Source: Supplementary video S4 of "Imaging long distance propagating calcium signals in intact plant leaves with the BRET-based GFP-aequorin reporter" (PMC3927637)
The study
The authors express G5A, a fusion of GFP and the calcium-sensitive luminescent protein aequorin, in Arabidopsis thaliana (Col-0, 35S promoter, all tissues). They test whether an ordinary cooled CCD camera can image free calcium in leaves, in intact plants and in excised leaves, under stimuli such as darkness and salt.

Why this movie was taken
It is the second example of a mature G5A leaf, cut from a soil-grown plant several weeks old, loaded with the cofactor coelenterazine and filmed in a dark chamber. At 1 min, 200 mM NaCl (100 µL in the methods) was put on the petiole; "NaCl" is printed in later frames. Panel A: bright-field view of the leaf, scale bar 1 cm. Panel B: light emitted by G5A, in grey levels, brighter when free calcium is higher; no excitation light is used. Each frame collects photons for 15 s. The clock is in min:s, from 00:00 to 17:00; 69 frames.

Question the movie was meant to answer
Does calcium-dependent light emission change in a detached leaf after salt is applied to the petiole, and if so, when and where?

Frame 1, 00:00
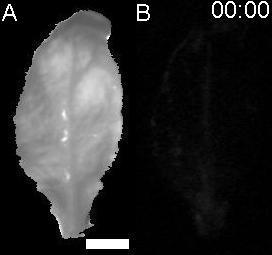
The system is a detached Arabidopsis leaf: a blade of mesophyll between two epidermal layers, served by a midrib whose xylem and phloem run down to the cut petiole. Living plant cells typically hold cytosolic free calcium near 100 nM, because pumps and exchangers drive it into the vacuole, ER and cell wall; a stimulus opens channels and calcium flows back down this steep gradient. G5A reports that rise. Calcium binding makes aequorin oxidise its coelenterazine, and the energy passes to GFP, which emits. Each loaded molecule fires essentially once, so brightness depends on calcium but also on how much charged reporter remains.

The experiment will put salt on the petiole, an ionic and osmotic stress known to raise calcium in roots, and ask whether cells respond only there or also farther along the veins and blade.

One minute before salt, the leaf is near rest. Most of the blade emits almost nothing, while the petiole end, the midrib and part of one margin glow faintly. Those cells may have slightly higher calcium left over from cutting and handling, but thicker tissue or better coelenterazine entry at cut and edge regions could give the same pattern; one frame cannot separate them.

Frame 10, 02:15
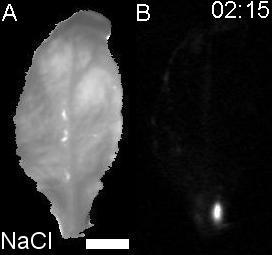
Petiole cells have answered the salt with a local calcium rise, and the response is now moving into the leaf. G5A begins emitting at the cut end in the same 15 s frame that salt is first marked. Most of the advance comes in one burst: between 01:15 and 01:45 the front moves about 7 mm tipward, roughly 0.2 mm/s. Emission then dips at 02:00 and recovers by 02:15 as an intense patch, elongated along the leaf axis and about 2 mm to one side of the midrib, while the front itself gains less than 1 mm.

The tissue first activated is dim again, so this is a travelling transient rather than a growing patch. Behind the front, pumps may be clearing calcium, or the charged aequorin may be spent.

Diffusion of NaCl over this distance would take hours. Either solution is drawn in through cut xylem or along cell walls, or cells relay the signal; in salt-treated roots, TPC1 channels and reactive oxygen support such a relay (PMC10441842). Wetting or osmotic shock could also contribute to the onset. The distant blade stays near baseline.

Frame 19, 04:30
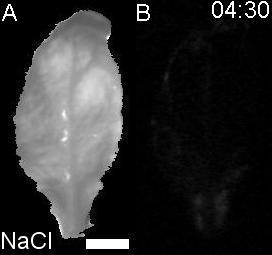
The calcium response leaves the petiole base and runs out into one half of the leaf, then fades near the margin. By 03:00 G5A emission has stretched from the basal patch into an arc curving away from the midrib. Its tip advances about 7 mm in 30 s, roughly 0.25 mm/s and similar to the first burst in the petiole. It then creeps only 2 to 3 mm more over the next minute as it nears the leaf edge, and the arc is almost dark by 04:30.

This narrow, curved route suggests a basal lateral vein, though the bright-field view does not resolve one. Xylem flow, or a relay by cells along the vein, could each produce it; salt-evoked waves in roots travel at about 0.4 mm/s.

Tissue on both sides of the basal midrib keeps a weak glow, so some charged reporter remains there. Calcium removal therefore probably explains part of the dimming, alongside aequorin consumption. The distal blade shows no new response.

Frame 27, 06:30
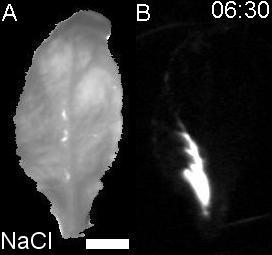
A second calcium response has ignited in the other half of the leaf, about five minutes after salt, and is invading it along what is probably a lateral vein. Until 05:45 the leaf base keeps only its weak, fading glow. At 06:00 cells along or just beside the basal midrib begin to emit as a line about 9 to 10 mm long, brightest toward its petiole end, and by 06:15 they emit intensely. In the next 15 s the tip advances about 7 mm, roughly 0.5 mm/s, faster than the first arc. Short spurs now project toward the margin, as expected if smaller veins branch off, although saturated signal blurs their width.

The response first appears about 5 mm above the cut end. In cut cotyledons, salt-evoked waves likewise start at varying points along veins rather than where salt was applied (PMC9586480). Salt drawn up a separate vascular bundle could explain the delay and one-sidedness, and so could a relayed signal that crossed the petiole unseen: wound-evoked calcium waves in Arabidopsis veins, which need GLR channels, reach about 1 mm/s. The half activated earlier shows no clear second response.

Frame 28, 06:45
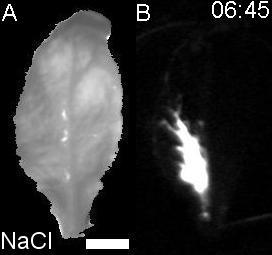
The second calcium response keeps climbing this half of the leaf, and it now spreads sideways out of its main path as well. The leading G5A emission advances about 4 mm in 15 s, roughly 0.3 mm/s and a little slower than before. It forks near the tip, with one branch heading toward the margin, which strengthens the case for a branching vein route. Lower down, tissue between the earlier spurs has lit up and the active zone has widened by roughly half to twofold. Most of this gain, up to about 2 mm, is toward the margin, with less than 1 mm toward the midrib. Saturation exaggerates the width, but mesophyll between the veins has probably joined in, through solute leaking from xylem or cell-to-cell relay.

The rear edge also moves forward, by about 3 mm, so most basal cells that lit up around 06:15 are already dim. Calcium removal or spent aequorin could explain this. A small focus on the petiole side of the rear edge stays lit, apart from the main zone. A weak new spot near the midrib hints at another branch. The opposite half stays dark.

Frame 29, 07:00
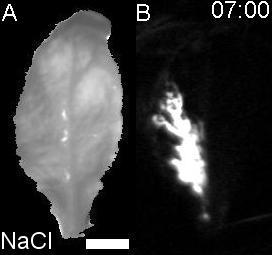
The calcium response has reached finer branches of the leaf's transport network, probably minor veins. The front advances another 6 mm toward the leaf tip, about 0.4 mm/s and somewhat faster than in the previous frame. There and at the end of the branch nearer the margin, G5A emission outlines small loops around dark islands roughly 1 mm or less across. Arabidopsis minor veins form closed loops of about this size around patches of mesophyll, so cells along veins probably respond first and the enclosed mesophyll has yet to follow. Poor coelenterazine loading in the islands could look similar. Xylem delivery and a vein-associated relay would both produce this order.

Behind the front, the lower spurs lengthen by 1 to 2 mm toward the margin, while midrib-side cells near the base begin to dim. The rear edge has barely moved, so recovery lags behind spread. Faint streaks near the midrib support the suspected inward branch. The opposite half remains dark.

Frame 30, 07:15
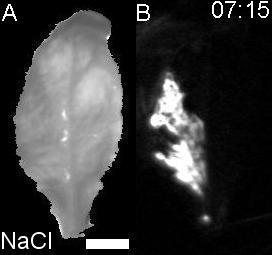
Mesophyll enclosed by the responding veins has now raised its calcium too. Most dark islands outlined by G5A emission at 07:00 have filled within 15 s, leaving only pinholes, so those cells were loaded with charged reporter and simply responded later; poor loading is now unlikely there. Over these sub-millimetre distances, either salt leaking from veins or cell-to-cell relay could be fast enough.

The front gains about 3 mm toward the leaf tip, roughly 0.2 mm/s and slowing, while a lower branch extends 3 to 4 mm toward the margin. Meanwhile the middle of the main path and the midrib-side strip fall from saturation to a mottled glow, splitting the active zone in two. Basal cells that lit up no later remain intense, so dimming does not simply follow arrival order. Calcium removal or reporter supply probably differs between tissues, or marginal branches are still being stimulated. The opposite half stays dark.

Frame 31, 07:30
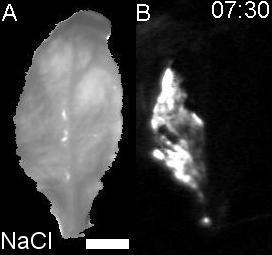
The calcium response is now a narrower band migrating toward the margin and leaf tip, while midrib-side tissue recovers. The leading G5A emission advances only about 2 mm, roughly 0.14 mm/s, so spread keeps slowing, as expected if flow or a relay weakens in finer veins. Near the front, midrib-side cells that were saturated at 07:15 have dimmed, whereas cells nearer the margin have joined in. Those sites stayed intense for 15 to 30 s; calcium removal or spent aequorin could each end the signal.

Beside the midrib, a faint patch has brightened into a streak 2 to 3 mm long. Its cells still held charged reporter and received the stimulus late, probably through an inward branch. Beaded emission from the lower zone also enters the dark gap between the two active areas, probably along a minor vein.

In the petiole, the focus left behind since 06:45 has brightened and crept about 1.5 mm toward the cut end, near 0.03 mm/s. Neighbouring petiole cells are thus still charged and respond in turn. Tipward xylem flow does not explain that direction; a slow cell relay or local diffusion could. The opposite half stays dark.

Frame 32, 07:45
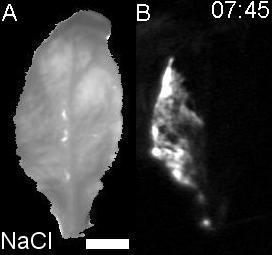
The calcium response has reached the leaf edge and now runs along it, while the blade behind recovers. The leading G5A emission narrows to a thin strip hugging the margin and gains about 2 mm toward the leaf tip, still near 0.15 mm/s. Lower on the margin, intense emission shifts about 2 mm toward the petiole and nearly meets the lower zone, closing the outer end of the dark gap. Lateral veins of Arabidopsis usually loop together near the edge, so a marginal vein is the probable route. Baseward spread rules out a purely tipward stream, but both looped xylem flow and a cell relay could produce it.

Inside this rim, most saturated tissue has dropped to a mottled glow. The midrib streak also faded within 15 s, and the lower zone broke into beads and stripes, so recovery or aequorin depletion is patchy. Small islands remain dark, now largely encircled. A round spot at the margin persists, possibly a hydathode, where vein endings converge. The opposite half stays dark.

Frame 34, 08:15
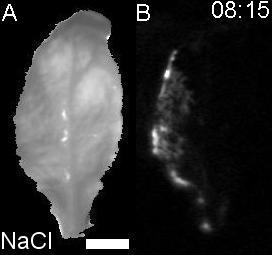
The calcium response is ending across the blade interior and persists mainly along the margin and in a basal strip. Between the midrib and the edge, G5A emission falls to a faint mottle within 30 s, and the midrib-side streak disappears. At the rim, the tipward end gains only about 2 mm, near 0.06 mm/s, as a beaded thread, so the stimulus is probably weakening in the narrowest veins.

Lower on the margin, the active cells again extend toward the petiole and by 08:00 join the round spot, which then dims by 08:15. A small patch just inside the rim brightens, suggesting local inward spread.

The basal strip has stayed lit for up to about 90 s, against 30 to 60 s for most tissue farther out. Those cells may still be receiving salt or clearing calcium slowly, and they must retain charged aequorin. In the petiole, the bright focus moves another 1 mm toward the cut end, and a weaker one follows it from the rear of the strip, so slow baseward spread continues. One enclosed island stays dark, whether unresponsive or lacking charged reporter. The opposite half shows no new response.

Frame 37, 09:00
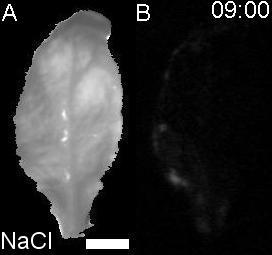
The second calcium response is shutting down across this half of the leaf, and no new region clearly ignites. Mesophyll recovers first: its mottled G5A emission is almost gone by 08:45. The marginal cells fade over 45 s to a faint thread, and the patch just inside the rim outlasts its neighbours. The basal strip remains the brightest tissue, though much weaker, and its midrib-side end dims first, so emission is now centred toward the margin.

Aequorin light rises steeply with calcium, so even a modest return toward rest could cause this rapid loss. Pumps and exchangers are probably clearing calcium, with reporter depletion contributing. The petiole focus stays bright until 08:30, then fades close to the cut end. Since 06:45 it has travelled about 3 mm baseward at a steady 0.03 mm/s, roughly a tenth of the tipward speed. The same wave thus spread both ways from its starting point, quickly with the veins and slowly against them, the slow part probably by local diffusion or cell relay.

The thread curving toward the leaf tip is too weak to count as a clear advance. On the opposite side of the basal midrib, a faint glow persists almost unchanged, so some charged reporter survives there without a renewed response.

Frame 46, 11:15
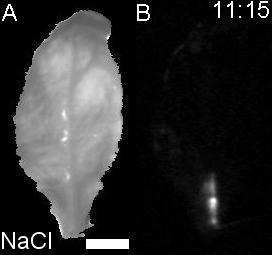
Petiole cells launch a third calcium response about nine and a half minutes after salt, and this one climbs along the midrib or a strand just beside it. The second response first finishes decaying: by 10:00 the basal strip has almost vanished, leaving faint traces at the rim. G5A then ignites by 10:30 within the petiole, 4 to 5 mm above the cut end, and emission extends about 7 mm tipward in 30 s, roughly 0.25 mm/s, then 2 to 3 mm in the next 15 s. Its brightest segment moves tipward more slowly and weakens. The lower end stays lit and creeps about 1 mm toward the cut end, the same slow baseward spread as in the second wave. A weaker patch spreads toward the half that responded second.

The narrow line suggests vascular cells or their immediate neighbours, which had kept charged aequorin through both earlier responses. Three ignitions minutes apart, each with its own route, fit salt reaching separate vascular strands at different times. Repeated cell relays, delayed by refractory tissue, remain possible. The distal midrib is still dark.

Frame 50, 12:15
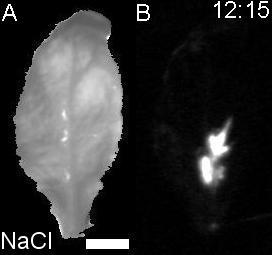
The third calcium response regains strength on the midrib and branches into blade tissue on both sides of it, so its weakening at 11:15 was temporary. Its front gains barely 1 mm by 11:30, then about 5 to 6 mm in 15 s (near 0.4 mm/s), before slowing to roughly 0.2 mm/s as it bends into the half that responded first.

There, G5A emission ends in a thin oblique tip with short side spurs, as expected if cells along a lateral vein and its branches respond first. On the other side, a spot present by 12:00 becomes an intense patch about 6 mm long beside the midrib, while a patch opposite it dims. Neighbouring tissues therefore peak at different times, perhaps because separate vein branches receive the stimulus at different moments.

Such strong emission shows that these cells kept plenty of charged aequorin. The lower midrib fades, through calcium removal or reporter depletion, and the petiole focus moves about 1 mm more toward the cut end as it weakens. Branched xylem delivery fits, but a vein-guided relay remains possible. The distal midrib stays dark.

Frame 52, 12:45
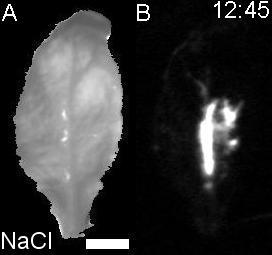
The third calcium response has now entered the distal midrib, which had stayed dark through both earlier responses. By 12:30 the basal patch has lengthened to about 9 mm. In the next 15 s it joins emission farther up, forming a streak about 17 mm long, and strong G5A emission gains about 6 mm at the tipward front, roughly 0.4 mm/s. Because this streak follows the midrib, the patch I placed beside it at 12:15 was probably part of a midrib strand. A faint thread runs another 6 mm tipward and curves into the half that responded second, so a lateral vein there is probably starting to respond.

In the first-responding half, the oblique branch moves toward the margin. Its base dims while the tip opens into spurs around a dark island, repeating the vein-before-mesophyll order. A smaller side patch also shifts outward by about 1 mm.

The streak's basal end retreats 2 mm as cells clear calcium or exhaust charged aequorin. One midrib feeding branches on both sides fits xylem delivery, but a vein-guided relay could do the same.

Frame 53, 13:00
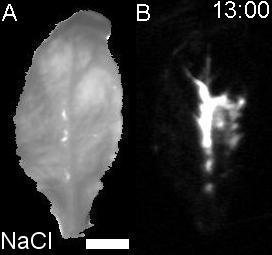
The third calcium response now travels as a pulse along the distal midrib and divides at another branch point. Strong G5A emission advances about 5 mm tipward (roughly 0.3 mm/s) while its basal end retreats about 6 mm, so the intense zone moves with little change in length, leaving only a bead and the older basal spot behind. Cells there are clearing calcium or running out of charged aequorin.

The faint thread of 12:45 has become intense near its base, confirming an early stage of activation along a probable lateral vein into the half that responded second. A second thread, about 8 mm long, follows the midrib itself toward the leaf tip.

On the other side, a new intense branch extends about 4 mm from the midrib. The outer patches there fade to a mottle with one bright spot, while the dark island fills weakly, so enclosed mesophyll again follows its veins. Near-simultaneous entry into several branches fits xylem delivery, but a vein-guided relay could also divide at junctions.

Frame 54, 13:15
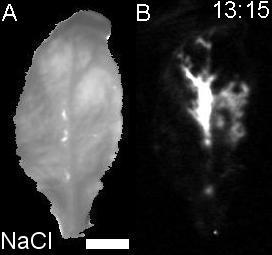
The third calcium response has reached the distal blade, where cells near the leaf tip answer ahead of the main front. A small patch of G5A emission appears there, about 9 mm beyond the strong midrib signal and at the end of the earlier thread, which itself stays dim. Salt may arrive quickly through the xylem and build up where veins end, but uneven sensitivity or charged aequorin could also skip the cells between.

The lateral branch into the half that responded second gains nearly 4 mm of intense emission (about 0.25 mm/s), and loops form beyond it where only a faint arc was visible. The midrib forks again into the other half, and spurs lengthen lower down.

In that other half, the branch that was intense at 13:00 has already faded to mottle, while emission spreads outward around a new dark island. The midrib trunk stays intense, perhaps through continued supply, although its basal end retreats about 3 mm. A sharp point at the cut end could be a detector event.

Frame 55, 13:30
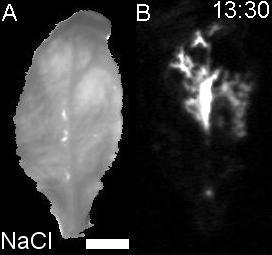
The third calcium response is strengthening near the leaf tip while cells nearer the midrib begin to recover. The small distal patch becomes an intense three-armed junction of G5A emission, and a fainter streak brightens just beyond it. This is a real response, with the form expected where minor veins meet. The midrib thread leading to it stays dim, so the stimulus probably passes cells that respond weakly or hold little charged aequorin.

In the half that responded second, the intense part of the lateral branch moves outward by about 3 to 4 mm (roughly 0.2 to 0.25 mm/s) and splits into several spurs, while its base falls to mottle. Lower spurs now outline a loop around a darker island, again suggesting veins before mesophyll.

The saturated midrib trunk narrows and its basal end retreats about 2 mm, through calcium clearance or reporter depletion. In the other half the brighter patches fade, but most of the mottled tissue is still active, and the fork entering it lengthens by 1 to 2 mm. The basal midrib spot left behind at 12:45 has meanwhile crept about 1.6 mm toward the petiole, near 0.035 mm/s, so slow baseward spread also accompanies this wave. The point at the cut end is gone, consistent with a detector event.

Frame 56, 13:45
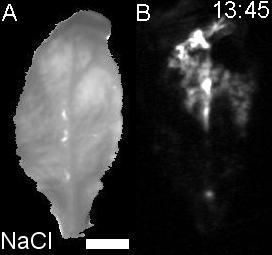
The calcium response now centres on the distal blade, where two of its branches are closing a loop as the midrib shuts down. Near the leaf tip, the three-armed junction swells into an intense patch about 4 mm across. One side of it reaches toward the tipward end of the lateral branch, which also brightens, and the gap between them shrinks from 2 to 3 mm to about 1 mm, bridged by weaker G5A emission. Converging fronts suggest one looped vein fed from both ends, by xylem flow or by relay. The enclosed island fills weakly, mainly on its basal side, again after its surroundings.

The streak beyond the junction brightens and gains about 2 mm toward the tip edge.

The saturated midrib trunk collapses from about 11 mm to two separate pieces, about 4 and 2 mm long, with weaker emission between and below them. Because most of its length dims within 15 s, rather than only at its rear, cells may be clearing calcium or exhausting charged aequorin together. The fork into the other half falls to mottle, and patches there keep fading.

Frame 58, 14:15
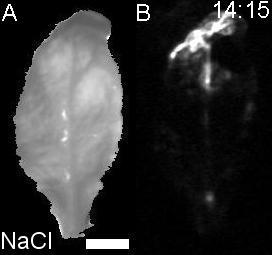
The third calcium response has reached the leaf tip and its edge, while most of the blade behind recovers. At 14:00 G5A emission from the distal junction and the lateral branch fuses into one band, completing the join. By 14:15 the band has narrowed to a strand hugging the margin, probably a looped marginal vein. Tipward, the faint streak becomes intense and crosses the midrib line, and fainter loops outline dark islands almost to the edge, again suggesting veins before mesophyll. The clock hides its far end.

The distal midrib outlasts the tissue around it. Its basal tail fades, but just tipward a line about 6 mm long holds nearly the same emission for 30 s and stays joined to the distal response by a thinner thread. These vascular cells may still be receiving the stimulus, which fits continuing xylem supply, or may clear calcium more slowly than mesophyll.

Mesophyll mottle on both sides nearly disappears within 30 s, through calcium removal or reporter depletion. The basal midrib spot stays lit but moves about 1 mm closer to the petiole, so its slow baseward spread continues.

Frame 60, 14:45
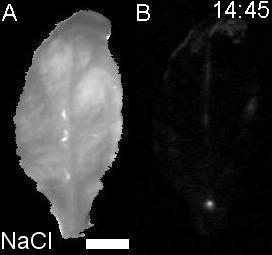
The third calcium response is collapsing across the distal blade, leaving only its vein lines and tip edge weakly active. In 30 s, G5A emission falls from saturation to a faint trace. The patch where the two branches fused dims first, by 14:30, while the tip strand holds one frame longer. Broad areas darken before the thin midrib and marginal lines, so vein-associated cells probably clear calcium more slowly, receive the stimulus longer or keep more charged aequorin. The faint rim reaching baseward from the fading strand is no brighter than it was before salt, so it is not a new advance. On the other side of the tip, weak emission still reaches the edge.

At the leaf base, the midrib spot brightens, becomes more compact and moves another 1.2 mm toward the petiole. It has now travelled about 4 mm in two minutes at a steady 0.035 mm/s. Tipward xylem flow does not explain that direction; a slow cell relay or local diffusion could. A small marginal patch in the half that responded first stays almost unchanged.

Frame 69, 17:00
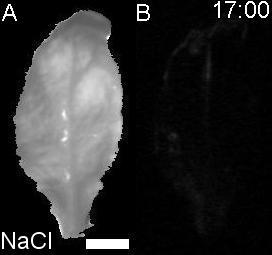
The leaf ends with most of its tissue near baseline, and no fourth response starts. The basal midrib focus, after two minutes of slow baseward travel, nearly vanishes by 15:00 and goes no farther, so that spread died out before reaching the cut end, through recovery, loss of stimulus or exhausted charged aequorin. The marginal patch in the first-responding half fades over about 90 s.

The distal midrib, about 8 mm of it, brightens slightly until about 15:45 and then declines only slowly, ending roughly twice as bright as before salt. These vein-associated cells probably hold calcium slightly raised, perhaps under lingering salt, though better reporter supply could contribute. The marginal thread has only returned to its starting level. On the other side of the tip, weak emission narrows to a strand at the edge, then fades. A faint ring in the second-responding half is slightly clearer, too weak to call a new response.

Calcium-dependent emission therefore rose in three successive, vein-patterned waves after salt, two of them with slow baseward spread in the petiole and basal midrib. Without dye tracing, a water control or a final discharge of aequorin, salt transport, cell relay and reporter depletion remain unresolved.

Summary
In resting leaf cells, pumps keep cytosolic calcium low. When channels open, calcium rushes in and G5A emits light, consuming charged aequorin. Before salt (00:00), this leaf glowed only faintly at the petiole, midrib and one margin. Petiole cells responded in the first frame marked NaCl (about 01:00). A first wave entered one half of the leaf as an arc and faded by 04:30.

At 06:00, a second wave ignited at the basal midrib, about 5 mm above the cut end. It branched through the other half, with probable veins first and enclosed mesophyll about 15 s later, ran along the margin, and had mostly faded by 09:00. A third wave began in the petiole by 10:30, again 4 to 5 mm above the cut, and climbed the midrib. It branched to both sides, reached the tip around 14:15 and collapsed by 14:45. Tipward fronts usually moved at 0.1–0.5 mm/s, too fast for simple diffusion over centimetres. Behind the second and third waves, small foci also crept toward the cut end at only about 0.03 mm/s. Xylem delivery, a cell relay, or both could carry the fast stimulus; the slow baseward spread more likely reflects relay or local diffusion.

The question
Yes: calcium-dependent emission rises after petiole salt, at the cut end first and then in three travelling responses. The 02:15 to 04:30 frames show the first, in one half; 06:00 to 09:00 the second, in the other; and 10:30 to 14:45 the third, along the midrib, both sides and the tip. The frame at 00:00 gives the resting comparison, and 17:00 shows near-complete return.

The movie answers "when and where" clearly for this leaf, but only partly shows that salt was the cause. It has one minute of baseline and no water or osmotic control, and emission also depends on remaining charged aequorin, so brightness is not calcium concentration.

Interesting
1. The three waves occupied largely different tissue: the first a basal part of one half, the second much of the other half, the third the midrib and distal blade. The last two started above the cut end; in cut cotyledons, salt-evoked waves also start at varying points along veins, and wound-evoked vein waves of similar speed (0.1–0.5 mm/s) fit bulk flow (PMC9586480). Separate vascular strands may have received salt at different times, or spent aequorin may have hidden repeats. The pattern is clear, the cause uncertain. Test: apply salt with a xylem dye and image a non-consumable calcium sensor.

2. Two modes of spread appear. Loops lit before the mesophyll they enclosed (07:00 to 07:15, and again after 12:45), while foci in the petiole and basal midrib moved baseward about ten times more slowly than the fast fronts (06:45 to 08:45, 12:45 to 14:45). The slow track also shows that petiole cells below the second wave's start still held charged aequorin. I am confident of the order and direction, less so that the loops are veins. Test: overlay cleared venation; compare water, sorbitol and *tpc1* or *glr* mutants.

3. At 17:00 the distal midrib was about twice as bright as at 00:00, perhaps from lingering calcium elevation or altered reporter supply, whereas the marginal thread had only returned to its starting level. Confidence in the cause is low. Test: discharge all aequorin and normalise.

